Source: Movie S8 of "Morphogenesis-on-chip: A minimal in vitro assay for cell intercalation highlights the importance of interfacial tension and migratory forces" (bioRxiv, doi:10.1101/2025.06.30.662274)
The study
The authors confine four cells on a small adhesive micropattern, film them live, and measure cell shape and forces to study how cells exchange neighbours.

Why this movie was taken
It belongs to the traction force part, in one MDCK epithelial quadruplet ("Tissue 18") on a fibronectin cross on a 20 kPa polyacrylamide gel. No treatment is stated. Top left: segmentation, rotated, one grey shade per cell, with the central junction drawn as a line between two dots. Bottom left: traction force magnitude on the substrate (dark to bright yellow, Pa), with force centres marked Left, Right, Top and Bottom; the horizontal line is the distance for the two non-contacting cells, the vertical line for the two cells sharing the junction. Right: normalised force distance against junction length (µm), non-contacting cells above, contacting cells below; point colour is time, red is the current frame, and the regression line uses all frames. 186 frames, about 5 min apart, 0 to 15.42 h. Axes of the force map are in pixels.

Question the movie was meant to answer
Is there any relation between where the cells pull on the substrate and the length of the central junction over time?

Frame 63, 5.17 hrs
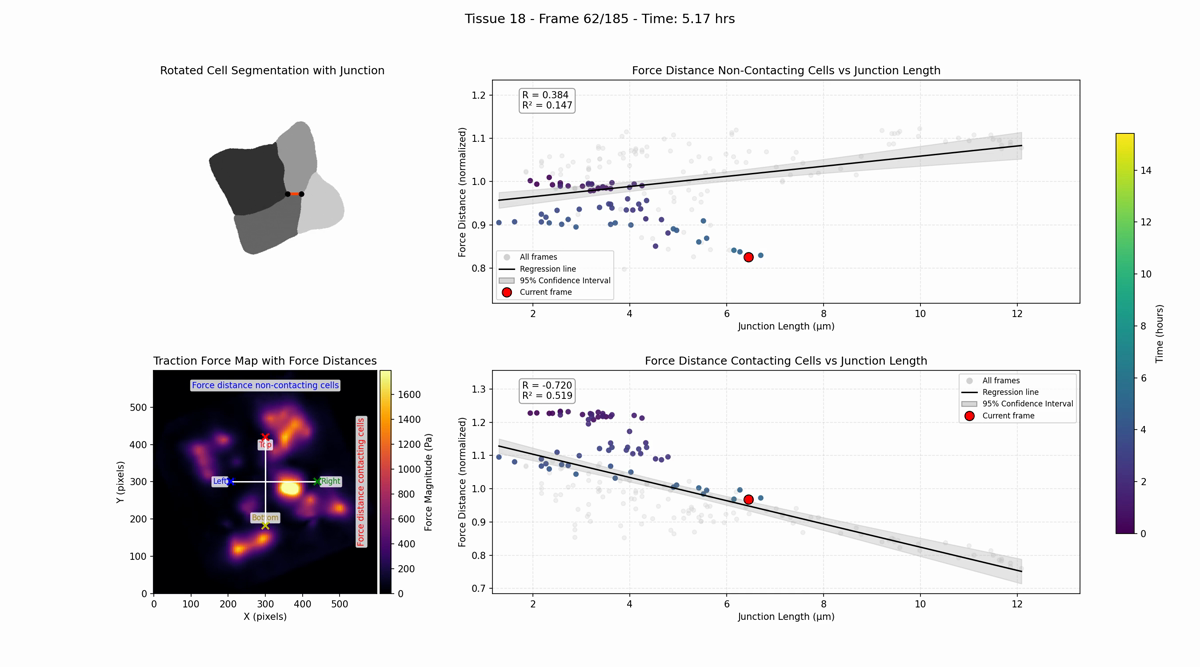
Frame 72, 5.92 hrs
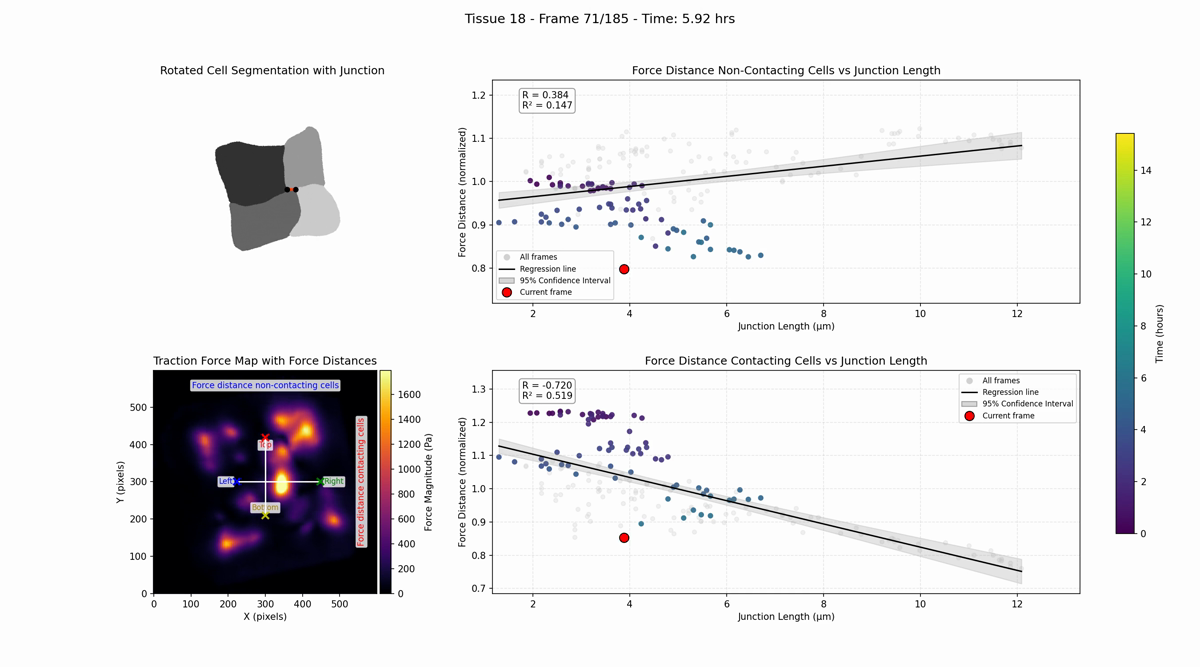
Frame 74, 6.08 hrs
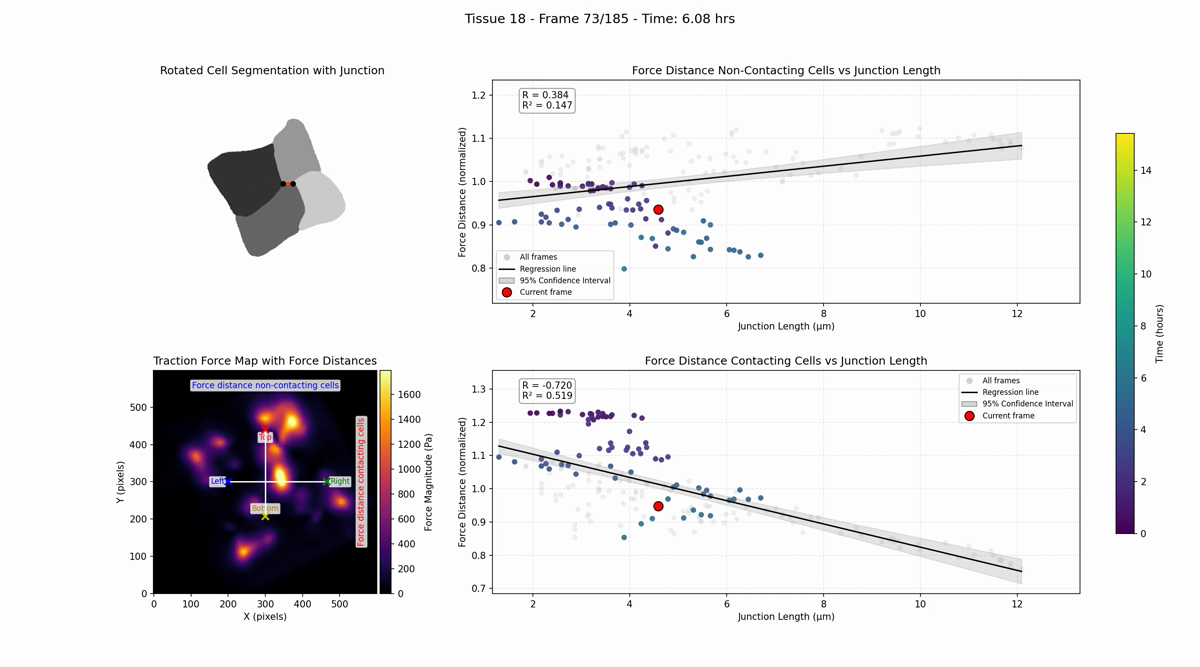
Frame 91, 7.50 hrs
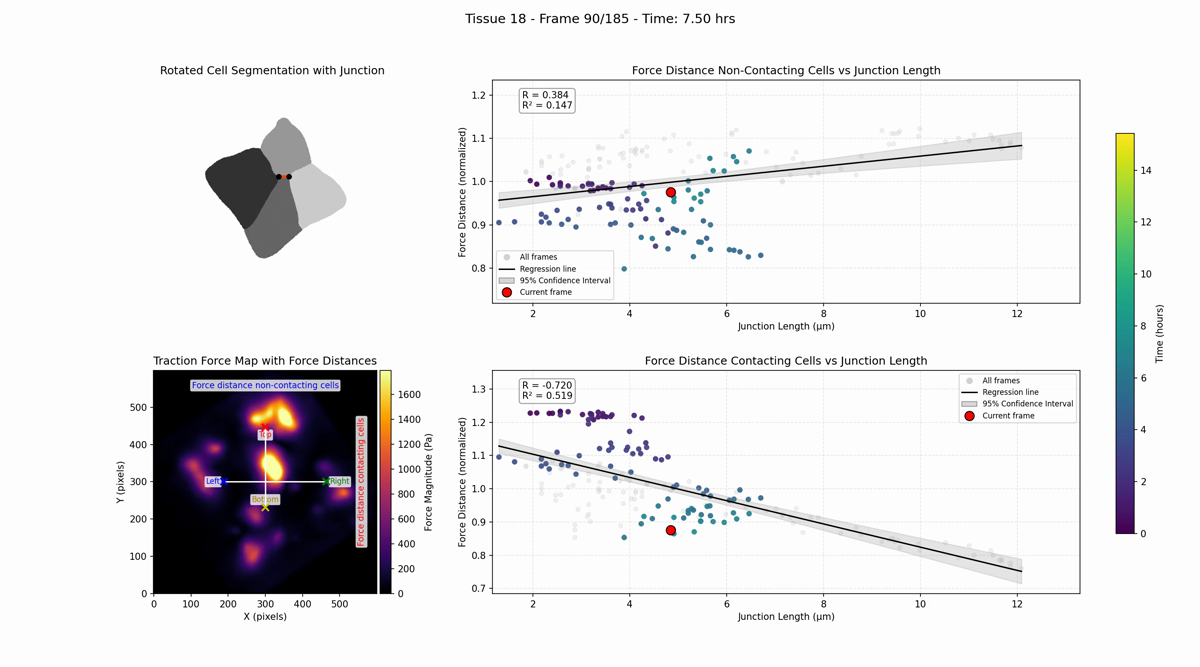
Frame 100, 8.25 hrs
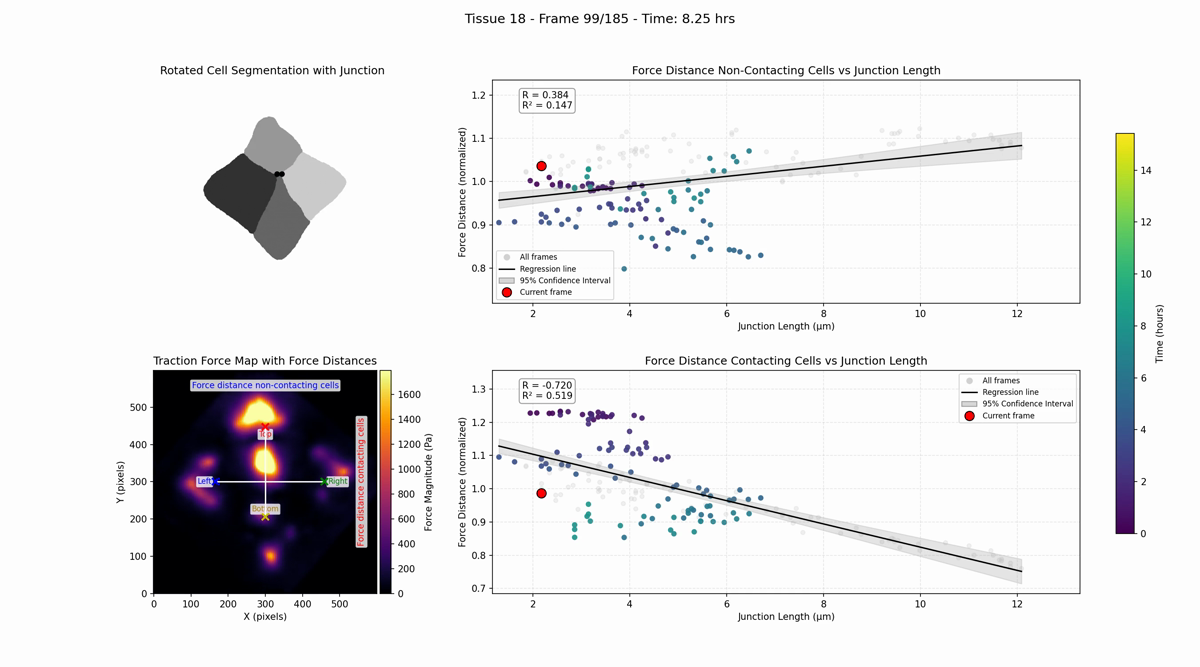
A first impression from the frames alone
The vertex hotspot may relocate by building a new focus ahead of itself and merging with it, rather than by sliding. Seen: around 5.67-6.17 h a weaker, separate traction focus lies between the saturated hotspot and the top cell's outer grip. By about 6.58 h the gap has filled into one streak. By 7.50-8.25 h the streak has condensed into a patch closer to the top cell, following the vertex. Known: mature focal adhesions on a substrate usually do not travel as a unit, and load moves by assembly at one end and disassembly at the other. Inference: the cells probably move their central anchor by leapfrogging adhesions as the vertex shifts. This could show how an adherent cell moves a tricellular or four-way contact over matrix. The notes record that the hotspot follows the vertex but do not describe this sequence.

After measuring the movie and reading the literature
Cells' central grip shifts, then fuses ahead
In the one four-cell group that can be checked, the strong pulling spot beside the central cell contact first shifted about 5 µm along the gel together with the contact, and only afterwards fused with a second, nearly stationary pulling spot already visible in the first frame.

This rests on one relocation in one tissue (1 of 1 traction movies). No adhesion marker, traction direction or pattern image is available, so mechanism is untested.

The reader saw a bright traction spot beside the central junction apparently relocate by building a second spot ahead and merging with it, instead of sliding. The movie rotates each frame to keep the junction horizontal, so I undid that rotation using the force map's faint border, checked by registration. Static corner foci then hold still to within a pixel.

The sequence as described is real. A separate second focus is present at 5.67-6.17 h, the gap fills by 6.58 h (saddle 96% of the second peak), and one patch nearer the top cell remains by 7.5-8.25 h.

The interpretation needs two changes. First, the second focus was not built ahead of the hotspot: a peak of about 390 Pa lies there in frame 1, while the hotspot passes 1,000 Pa only around frames 25-29. It is hidden by labels in some frames in between, so continuity is inferred. During frames 63-77 it nearly doubles in strength in place. Second, the hotspot shifted 4-5 µm before the two joined, front and rear together at every threshold from 900 to 1,750 Pa. About three quarters of the vertex's travel was complete by then, and it barely moved while the gap filled. Merging is therefore not how the hotspot kept up with most of the vertex's movement, though it may matter for the last quarter.

Evidence against a clean story: from frame 74 a model of fixed sites fits better than a shifting hotspot, all fits are poor because the display clips at 1,800 Pa, and velocity correlations show no lead or lag. Whether the moving spot is one sliding adhesion or a cluster renewing at one end cannot be decided.

The fibronectin cross has a small central diamond. A pattern fitted only to outer foci passes within 3.3 px of the hotspot's path and the second focus, but its fitted size is too small for the calibration, so I treat it as a hint.

Tissue 18 never intercalates in the paper's own trace, so this concerns a contact shifting, not neighbour exchange. The paper analyses force-centre distances and, in passages read, does not discuss the hotspot, although Fig 3B shows one. Sliding adhesions that absorb stationary ones are known in follicle cells. What is left as new is modest: one traction-level case beside a four-cell contact. Next test: paxillin with E-cadherin, unclipped vectors, imaged pattern.

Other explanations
First reader's leapfrog onto a newly built focus, no sliding (about 10% as stated): fusion is real, but the second site predates the hotspot and the hotspot shifted 4-5 µm before joining. A weaker version, load moved onto an existing site ahead, is supported for stage 2 and may serve the last 22-26% of vertex travel.
Front assembly/rear disassembly of several unresolved adhesions (about 45%, as the microscopic form of stage 1): also gives parallel edges; not separable from a truly sliding adhesion here.
Load exchange between only two fixed sites (about 15%): fixed-template residual is worse than a shifted hotspot at frames 62-72 (0.38 v 0.28 at 62; 0.71 v 0.52 at 68; 0.68 v 0.61 at 72), equal at 60, but better from 74 on (0.59 v 0.62; 0.46 v 0.64 at 78). All residuals are high, so this is weak evidence.
Rotation or interpolation artefact (<3%): survives derotation; angle error is about 1 px.
Reconstruction smear (about 8% for the streak): the two foci were resolved for many frames under the same processing, but smear may exaggerate the final filling.

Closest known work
PMC8610420 (opened), Drosophila follicle cells: front adhesions stay stationary on the substrate; sliding adhesions move with the trailing edge; 74% of sliding adhesions merge with at least one stationary adhesion. Same: a moving focus merges with a stationary one. Left as new: the sequence at traction level, next to a four-cell contact on a micropattern, once.
Abstracts only: PMC11217342, KANK1-talin linkage makes an adhesion slide after a local traction rise; PMC5394287, constrained adhesions on aligned tracks orient traction; PMC4300730, force transmission in epithelial clusters; PMC10511242, doublets on H-patterns. None of these abstracts describes this sequence.

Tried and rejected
First edge-angle fit locked onto the plot axis; redone with overlays masked. Velocity lag correlation: broad weak maximum, 0.47 at most, no lead or lag. Two-template against shifted-template fits: limited by clipping, turn in favour of fixed sites from frame 74. Pattern fit: positions match, size does not. No traction map in sampled S7 and S9 frames. Traction direction is not shown. My earlier wording "four-cell rearrangement" was dropped: Tissue 18 does not intercalate.

